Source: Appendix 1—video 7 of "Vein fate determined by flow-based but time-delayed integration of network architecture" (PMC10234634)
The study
The authors film living vein networks, either whole or as close-ups of single veins, measure vein radius and fluid flow, and ask what governs how individual veins change in size.

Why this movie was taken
It is one of three whole-network recordings (specimen #2), used alongside the main specimen. Microplasmodia were put on nutrient-free 1.5% agar, grew into a network overnight in the dark, and the network was trimmed and imaged from 1 h later. No treatment or label is described. Single bright-field panel, 1x/0.25 objective; transmitted light intensity is used as a measure of vein radius, thicker veins being darker. Caption: one frame per 6 s, 5.36 µm per pixel (may not hold if the file was resized). The printed clock runs 0:00:00 to 0:16:38, about 2 s per distinct frame, which disagrees with the caption (6 s would give about 50 min), so the true duration is uncertain.

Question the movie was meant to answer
How does each part of the network change over time, if at all, and does this differ between veins and regions?

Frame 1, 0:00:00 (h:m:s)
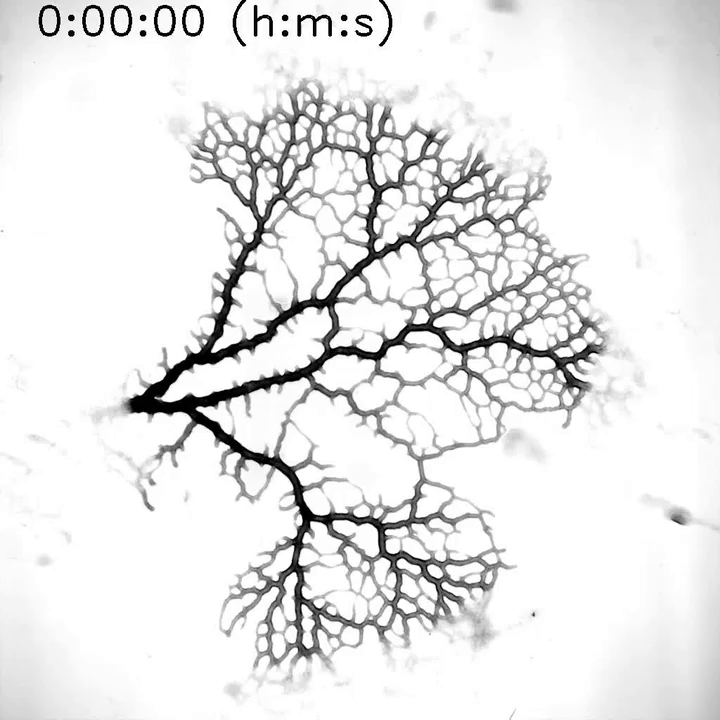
This Physarum network is one giant multinucleate cell, with no walls between its veins. From other work, each vein is a tube of gel-like, actomyosin-rich cortex around fluid endoplasm. Rhythmic contractions of the cortex, with a period of about 1–2 minutes and coordinated across the body, drive the endoplasm back and forth, carrying nuclei, nutrients and signals. Over many contraction cycles, flow is thought to feed back on the wall, so a vein may widen, hold steady or shrink. The movie asks whether veins in one connected, unfed cell share a fate or diverge by position.

At this moment the cell is already strongly hierarchical. A few thick trunks, which absorb the most light, converge on a blunt stump, probably where the network was trimmed. They branch into two fans, whose margins break up into fine meshes of closed loops. Because the loops offer alternative routes, some veins could be lost without cutting off a region. Thin veins bridge the gaps between trunks, and a slender link joins the two fans. The short dead-end spurs along the trunks are probably remnants of retracted side veins, suggesting that pruning had begun before filming, though some could be new sprouts. One frame cannot show flow or contraction.

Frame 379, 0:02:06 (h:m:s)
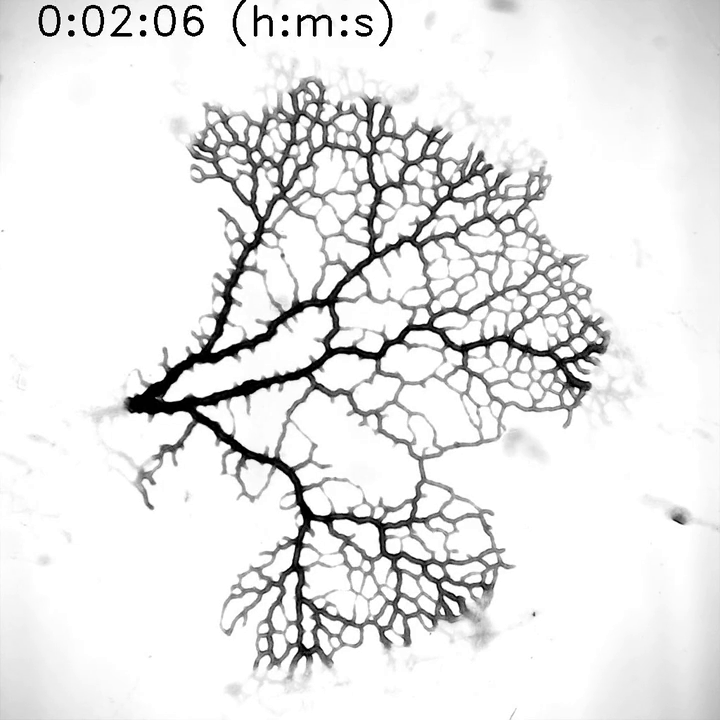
The cell is probably shifting endoplasm from its trunks toward its margins while keeping its wiring intact. The outermost veins of both fans have filled: their tips are darker and blunter, most clearly along the far edge of the upper fan, while the trunks have slimmed slightly. The margins also pulse, swelling and draining in cycles of very roughly a minute on the printed clock, as expected of the contraction rhythm. At the far edge, however, each dip is shallower than the one before, so the filling outlasts a single pumping phase and looks like a net transfer across about two cycles. The true time scale stays uncertain because the clock may run short.

Just beyond the upper margin, pale areas now resolve into faint loops. These are probably nearly emptied veins or slime tracks left by an edge that retreated earlier, with the cytoplasm gathered into the swollen tips behind them, though thin new outgrowth is not excluded.

The main loops, the thin bridges and the link between fans all persist, so no clear vein loss has occurred yet.

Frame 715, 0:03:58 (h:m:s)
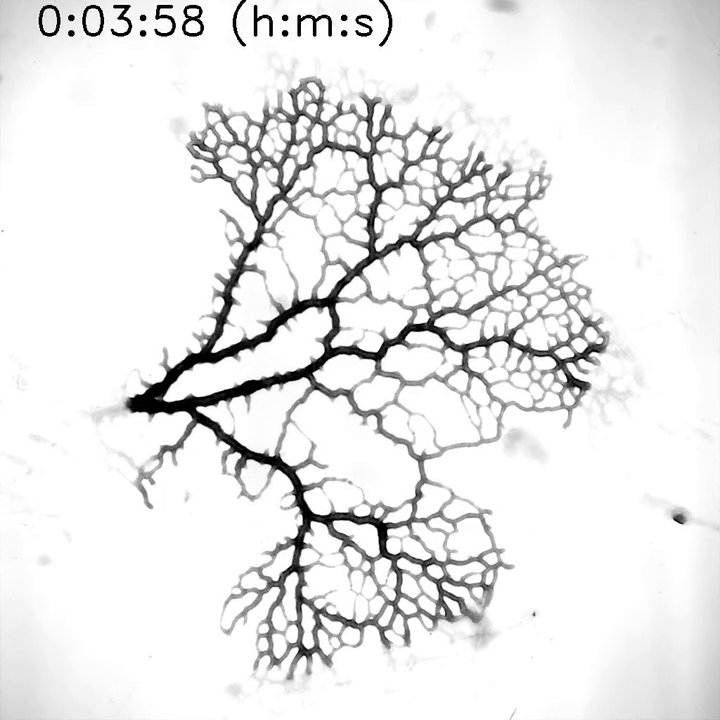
The cell is now redistributing endoplasm between neighbouring veins. In the upper fan, an arching cross-vein joining two trunk branches has thickened over several samples, while the fine mesh on its outer side has slimmed. In the lower fan, the side branch toward the link has filled as the trunk running to the far margin thinned. Adjacent veins of one cell are therefore diverging, possibly because flow is being rerouted through some paths, though flow itself is not visible and a contraction phase could still explain part of this.

The tips on both margins drain and refill with the rhythm, and most of the far edge's earlier gain is now gone, so that trunk-to-margin transfer did not last. The near-side trunk has not recovered what it lost, however, and is still slimming through the cycles. Much of its content probably now sits elsewhere in the network, including the thickened cross-vein and side branch.

Some of the thinnest interior veins, including small loops within the upper fan, have become fainter and uneven, as expected if their lumens are emptying. They can still be traced, so I see no definite disconnection, and the trunks near the stump remain thick.

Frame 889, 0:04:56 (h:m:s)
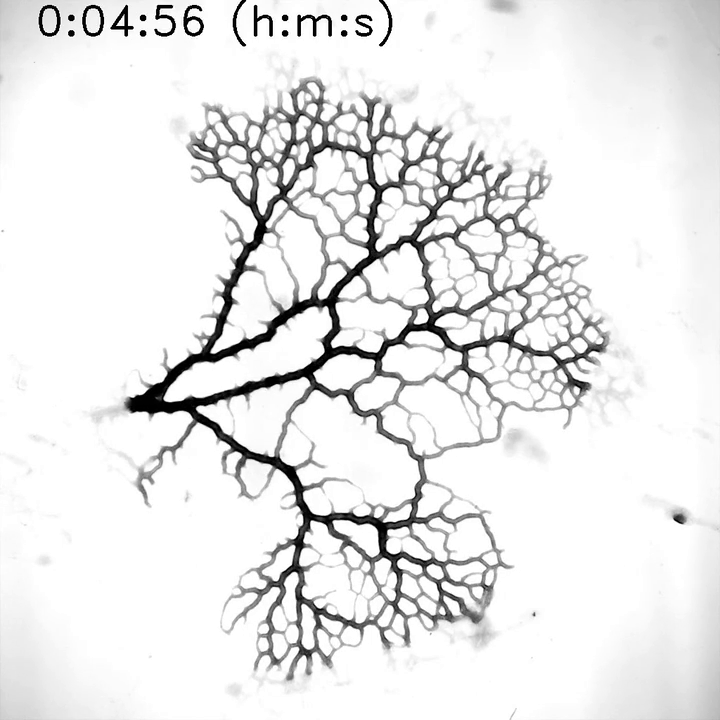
The cell is now filling the cross-connections between its trunks. In the upper fan, the connector between the upper and middle trunks has swollen, mostly late in the interval. The chain of veins leading from the middle trunk through the link into the lower fan is also thicker than at the last note. Meanwhile, the arched section of the middle trunk and the trunk from it back toward the stump look slightly slimmer, so endoplasm has probably moved from trunks into these bridges. The link did not thicken steadily, so a pumping phase remains the simplest explanation; lasting widening would have to outlast several cycles.

Beside the swollen connector, the mesh of tiny loops has instead faded, with walls that are patchy in places. Close neighbours are therefore behaving differently, perhaps because the wider vein offers an easier path and starves the mesh of flow, which is not visible here. Most loops remain traceable, so I cannot call this pruning yet.

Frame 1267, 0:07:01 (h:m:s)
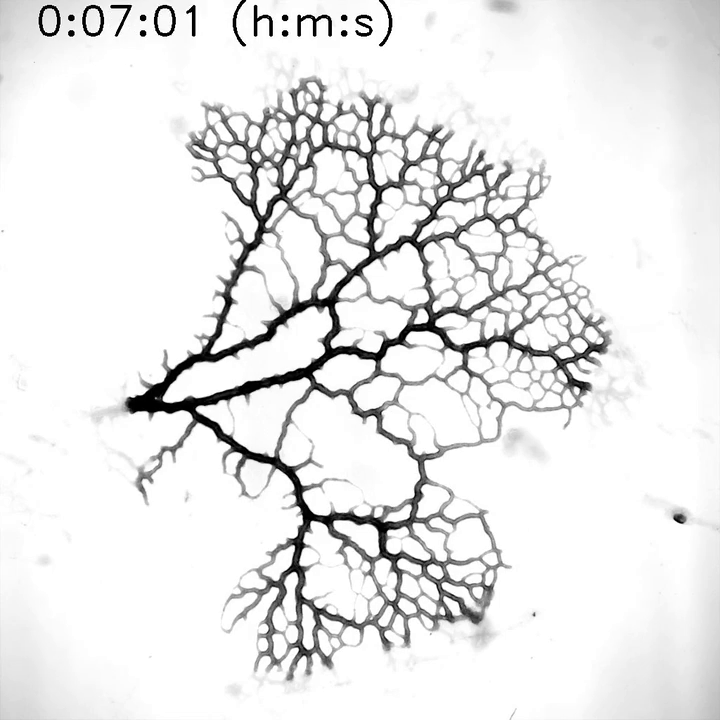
The cell is keeping its central connector wide while it begins to break the finest veins beside it. The connector between the upper and middle trunks widens further early in the interval, then eases slightly, but it remains clearly thicker than before it swelled. It has now stayed that way through more than one contraction cycle, each lasting about a minute on the printed clock, so its widening is more than a pumping phase. The link to the lower fan likewise fills and stays full. The upper fan's arching cross-vein slims but keeps part of its gain. The middle trunk's refilling back to the stump is different: it is a brief pulse late in the interval, as expected of pumping, while the near-side trunk goes on slimming.

In the mesh of tiny loops beside the connector, crossbars between larger strands have parted. Short stubs remain on both sides of the gaps and do not rejoin when neighbouring veins refill, so this is probably real pruning. The strand running lengthwise through the mesh persists, though thin and beaded. Parallel routes may leave the crossbars too little flow to maintain their walls, but flow is not visible.

Veins in one cell are therefore diverging locally, a widened connector beside failing crossbars.

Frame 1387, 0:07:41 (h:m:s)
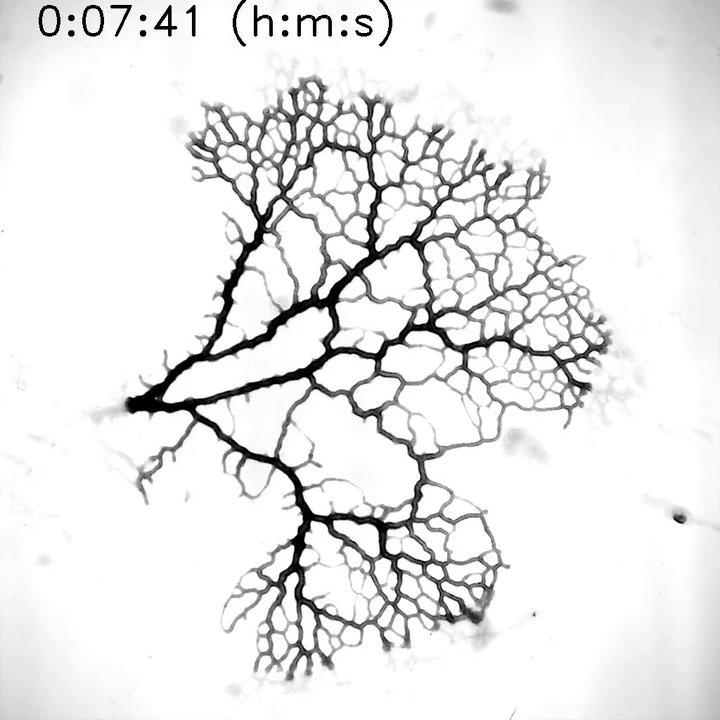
The cell is now filling its upper branch system at the expense of the middle trunk. The upper trunk and the trunk along the near side of the upper fan swell in a pulse, and the fan's arching cross-vein darkens again. Meanwhile, the middle trunk back to the stump slims, undoing its recent refill, and its far branches narrow slightly. Opposite changes in trunks that share one stump fit the cortex contracting in one region while relaxing in another, so endoplasm probably shuttles between them, though flow is not visible.

The thin side vein that leads from the upper trunk into a central bridge fills steadily through the whole interval, without the rise and fall of the trunks. It is now clearly thicker than the bridge's other root beside the trunk junction, so two routes into one vein are becoming unequal.

In the mesh beside the connector, the lengthwise strand refills and smooths, so faintness alone does not mean a vein is being lost. The parted crossbars stay as stubs, so here the strand that still carries a through route recovers while the broken ones do not. The main loops and the link to the lower fan remain intact.

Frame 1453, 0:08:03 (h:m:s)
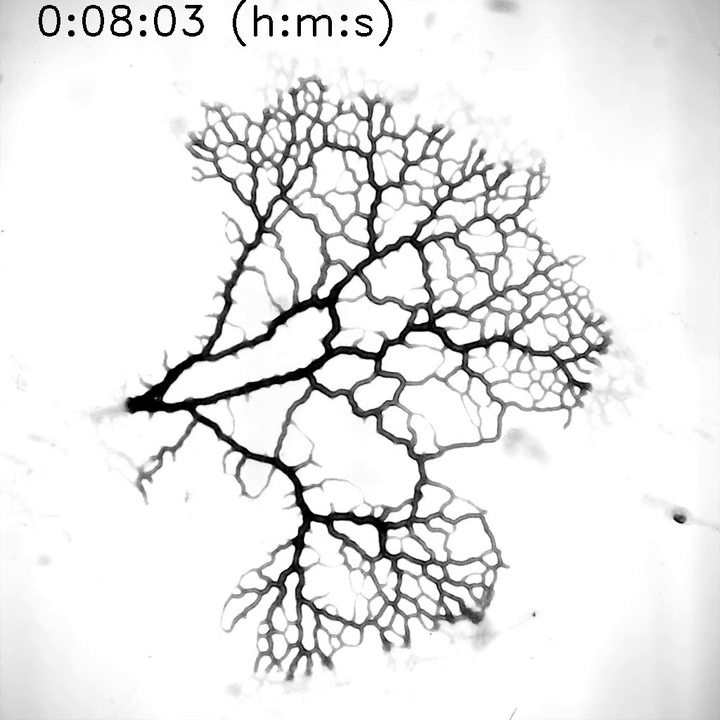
The cell is emptying the upper branches it had just filled, while central veins take up endoplasm. The trunk along the near side of the upper fan slims steadily, the upper trunk narrows past its branch point, and the arching cross-vein thins again. Such a quick reversal, without any break in the tubes, fits the cortex there entering its contracting phase and squeezing fluid out, rather than remodelling of the wall. The middle trunk back to the stump fills slightly, so the opposition between trunks partly reverses.

Some of that fluid probably goes into the thin bridge running from the upper trunk toward the far branches of the middle trunk, which has darkened and widened. The bridge is now continuous with the thickened side vein from the upper trunk, while its other root beside the trunk junction becomes thinner. Endoplasm therefore probably enters by the side vein, leaving the root as the weaker of two parallel routes.

In the mesh beside the connector the lengthwise strand also fills, while the crossbars lost earlier stay as stubs. Since these thin veins can refill, small calibre alone does not commit a vein to shrinking; its position in the network may matter more.

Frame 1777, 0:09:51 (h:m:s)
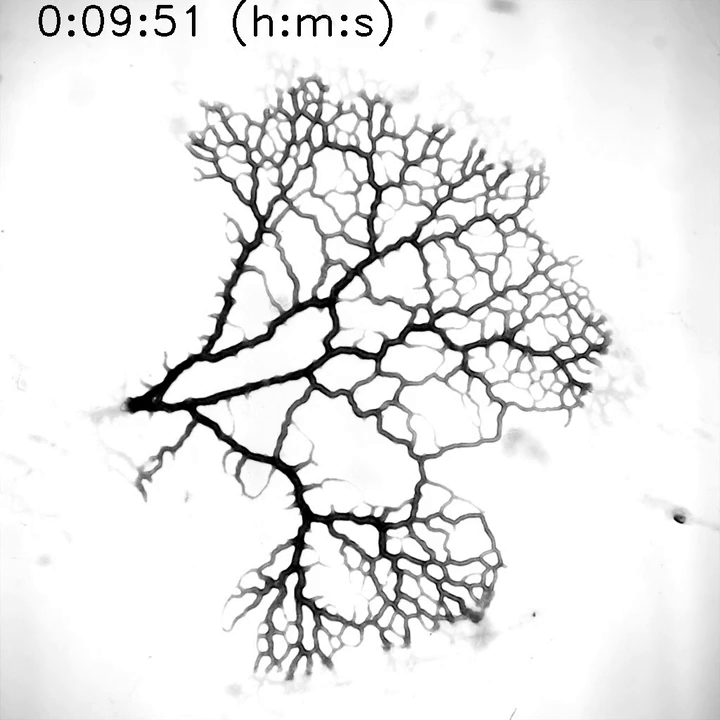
The cell is draining its central cross-connections while it fills the near-side and lower trunks. The connector between the upper and middle trunks slims, as does the chain of veins leading toward the link. Meanwhile the trunk along the near side of the upper fan recovers part of its width, and the lower trunk and its continuation into the lower fan thicken. The middle trunk does not share in this. The bridge that filled at the last note pulses with the rhythm but keeps most of its gain, and its side vein does too. Their widening has now lasted through at least one full cycle, unlike a simple pumping phase, while the bridge's direct root stays thin.

Some of the weakest veins are now breaking. Among the tiny loops beyond the connector, one now ends as a hooked stub where a fainter strand had closed it. Inside the lower fan, thin strands across the central gap empty almost to invisibility, refill, then empty again, leaving tapering ends. A collapsed lumen can therefore reopen, and only gaps that outlast such refilling count as lost. The slender outer loop on the fan's near side stays closed, though faint. Losses are so far confined to fine side routes; the trunks and the link still connect both fans.

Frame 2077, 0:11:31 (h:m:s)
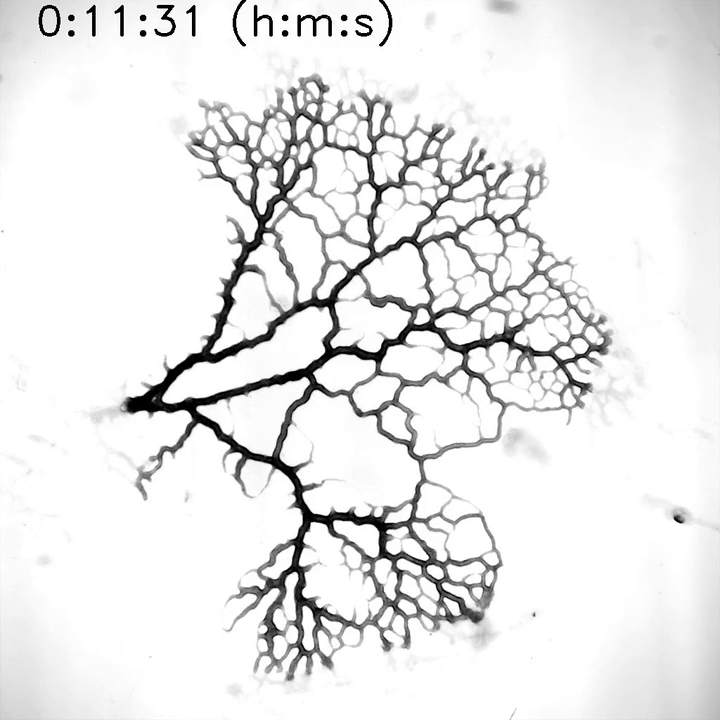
The cell appears to be pinching off one root of a central bridge, a step toward pruning inside the network rather than at its edge. The bridge's root beside the trunk junction, already the thinner of two, beads and fades to a faint, interrupted strand. Its remaining stretch instead swells progressively, ending bluntly where the root has gone. The failing root is too slender to supply that volume, so endoplasm probably comes from neighbouring veins: the upper trunk and the bridge's side vein both slim late in the interval. The bridge still joins the far branches and, by that side vein, the upper trunk. This spare route may be why the root could be lost, though a strand too thin to resolve may persist.

Pumping continues around it: the middle trunk and the far branches of the near-side trunk fill while the arching cross-vein slims. The cross-vein joining the lower and middle trunks thickens to about twice its starting darkness, so some slender veins are gaining.

Elsewhere, a curved loop inside the chain's arm opens into two facing stubs, and the tiny loops beyond the bridge fade further. In the lower fan, short branches near the near-side margin begin to swell. Trunks and the link between fans persist.

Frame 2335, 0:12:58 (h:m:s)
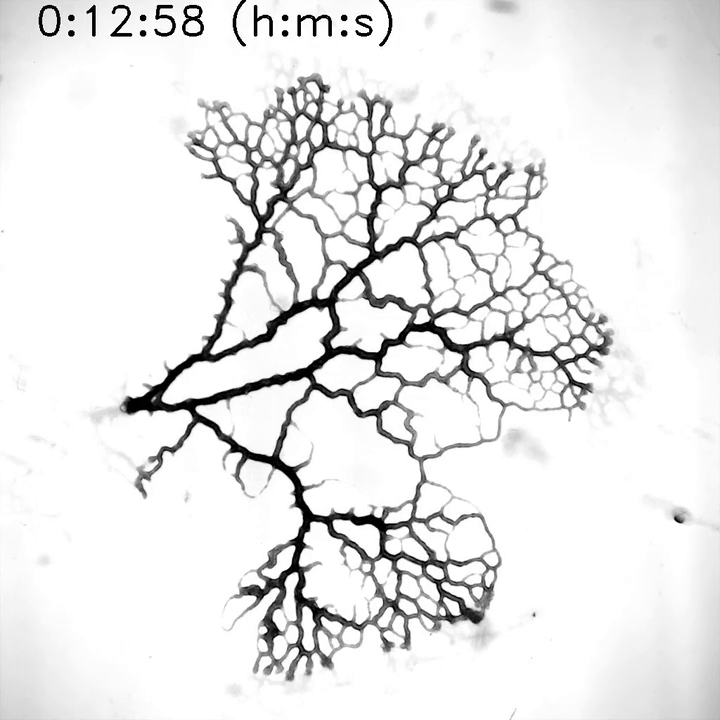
The cell is rerouting the damaged bridge through its spare connection. The root beside the trunk junction has not refilled, so its loss outlasts the pumping seen so far, although a faint strand may remain. The side vein joining the swollen stretch to the upper trunk, which had narrowed by the last note, instead widens past its earlier size until the bridge enters the trunk almost continuously through it. Endoplasm entering the bridge probably now takes this path. The redundancy suggested earlier is therefore real: one route shrinks while its neighbour grows. This second, larger gain favours lasting widening, though part of it is a filling phase.

Around it the rhythm continues: the upper fan's arching cross-vein and the arched section of the middle trunk fill, while the near-side trunk slims. A dark knot is building just beyond that trunk's fork, and in the lower fan a few short side branches swell into lumps even as the descending trunk narrows. Endoplasm is thus gathering in particular side veins rather than shuttling evenly. The tiny loops beyond the bridge stay faint and partly open, and the thin strands that crossed the lower fan's central gap have become short stubs. The link between fans persists.

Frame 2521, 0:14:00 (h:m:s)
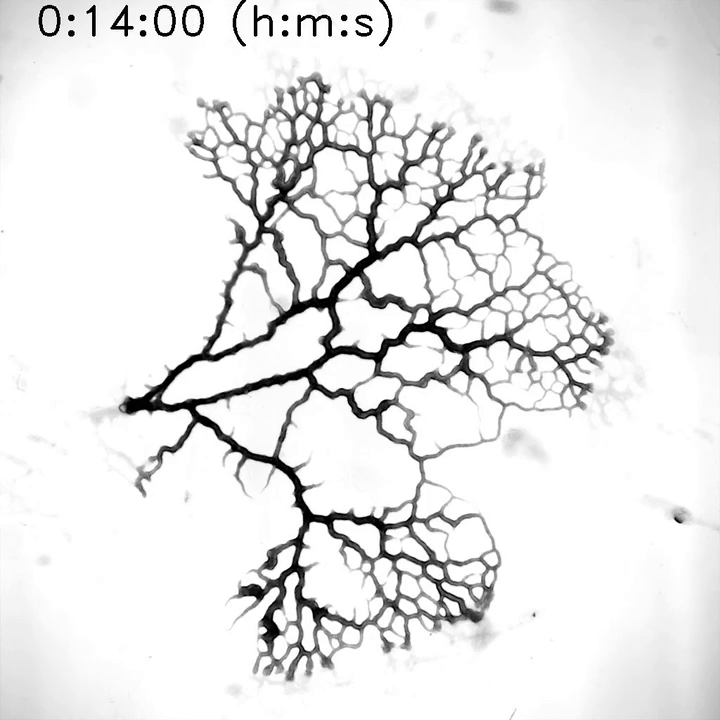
The cell is now losing fine loops along the lower trunk, and the breaks leave spurs behind. Slender loops that were traceable at the last note, one below the trunk and one beside the cross-vein to the middle trunk, no longer close and survive only as tapering stubs. A faint strand between the two trunks nearer the stump has parted too, and the lower fan's near-side outer loop has opened. This supports the idea that dead-end spurs are remnants of pruned veins: the lumen probably collapses along the thinnest stretch and the remaining cytoplasm retracts into the trunk.

While these veins go, endoplasm accumulates in a few others. Short branches at the lower fan's near-side margin have swollen further and darkened. The looped stretch of the chain toward the link develops dark swellings, and the knot beyond the near-side trunk's fork keeps filling as that trunk slims. These gains continue over more than one contraction cycle, so they are not simply pumping, whereas the arching cross-vein's filling still could be.

The bridge's spare connection stays wide and its lost root has not refilled, favouring lasting rerouting. The main trunks and link persist.

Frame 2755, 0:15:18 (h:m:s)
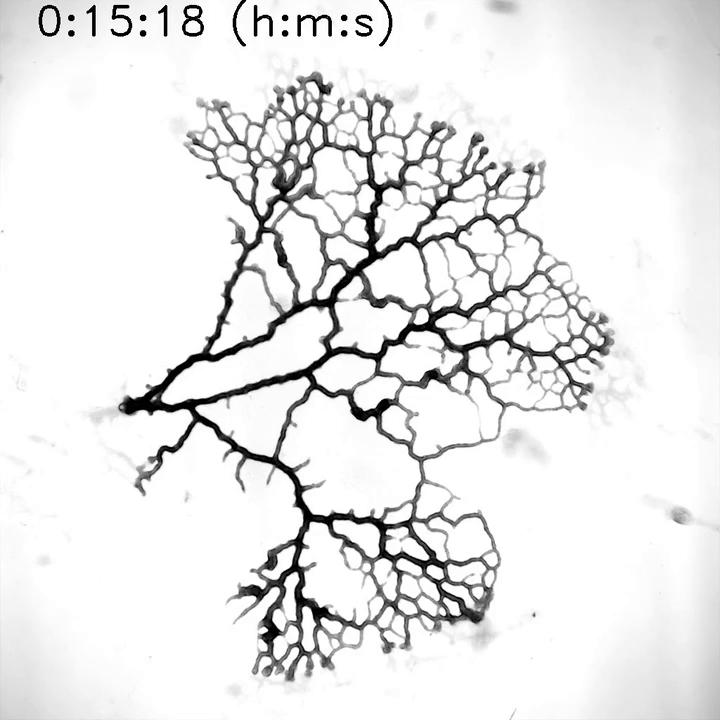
The cell is squeezing its central conduits, and endoplasm is collecting unevenly as swellings in a few of their side veins. The connector between the upper and middle trunks and the arched section of the middle trunk slim progressively. Meanwhile the chain toward the link beads further: its looped stretch swells into a dark lump while the vein feeding it narrows, and a second lump grows on the side vein below the arch as its inner arm thins to beads. Such beading is probably fluid trapped where neighbouring segments constrict, much as the bridge swelled beside its failing root, so these narrowed arms may be next to shrink. A contraction phase could add to this, but the lumps gain from cycle to cycle.

The bridge's spare connection pulses and eases slightly, yet it stays well wider than at the start, and the lost root still has not refilled, so the rerouting still holds. Part of the fluid in the bridge has drained, leaving a swelling in its bend.

In the upper fan, the middle branch swells and many margin tips fill. In the lower fan, swollen near-side branches partly drain, and some spurs along the lower trunk shorten, supporting retraction. The link persists.

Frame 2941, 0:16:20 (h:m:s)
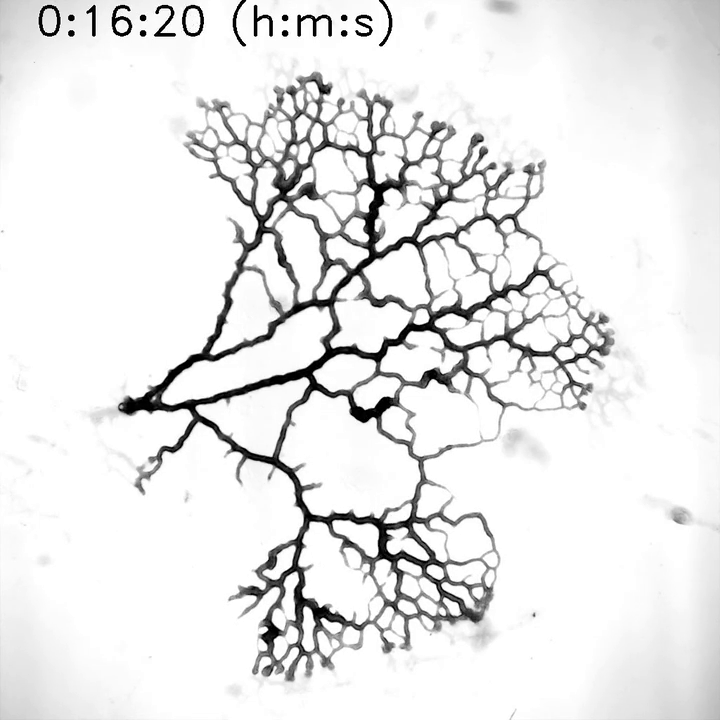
The cell is shifting endoplasm from its upper trunk back into its middle trunk while swellings elsewhere keep growing. The upper trunk and the elongated side vein off the near-side trunk slim slightly. The middle trunk first empties, then refills back to the stump, and its branch toward the upper far margin fills while the neighbouring far branch narrows. This opposition again fits cortex contracting in one region as another relaxes.

Below the arch, the slender inner arm flagged at the last note breaks up. It beads early in the interval and then appears as short stubs, while the neighbouring lump remains. This supports narrowing before loss: the collapsing tube probably pinches and its residue withdraws into attached veins, although an unresolved strand could persist.

The chain's dark lump grows further, and the upper fan's middle branch swells into an irregular dark stretch. Neither follows the trunks' rhythm, so endoplasm is accumulating there rather than passing through. The bridge's bend drains and its spare connection narrows a little but is still nearly twice its starting width, with no refilling of the lost root. The main trunks and inter-fan link persist, keeping losses confined to fine side routes.

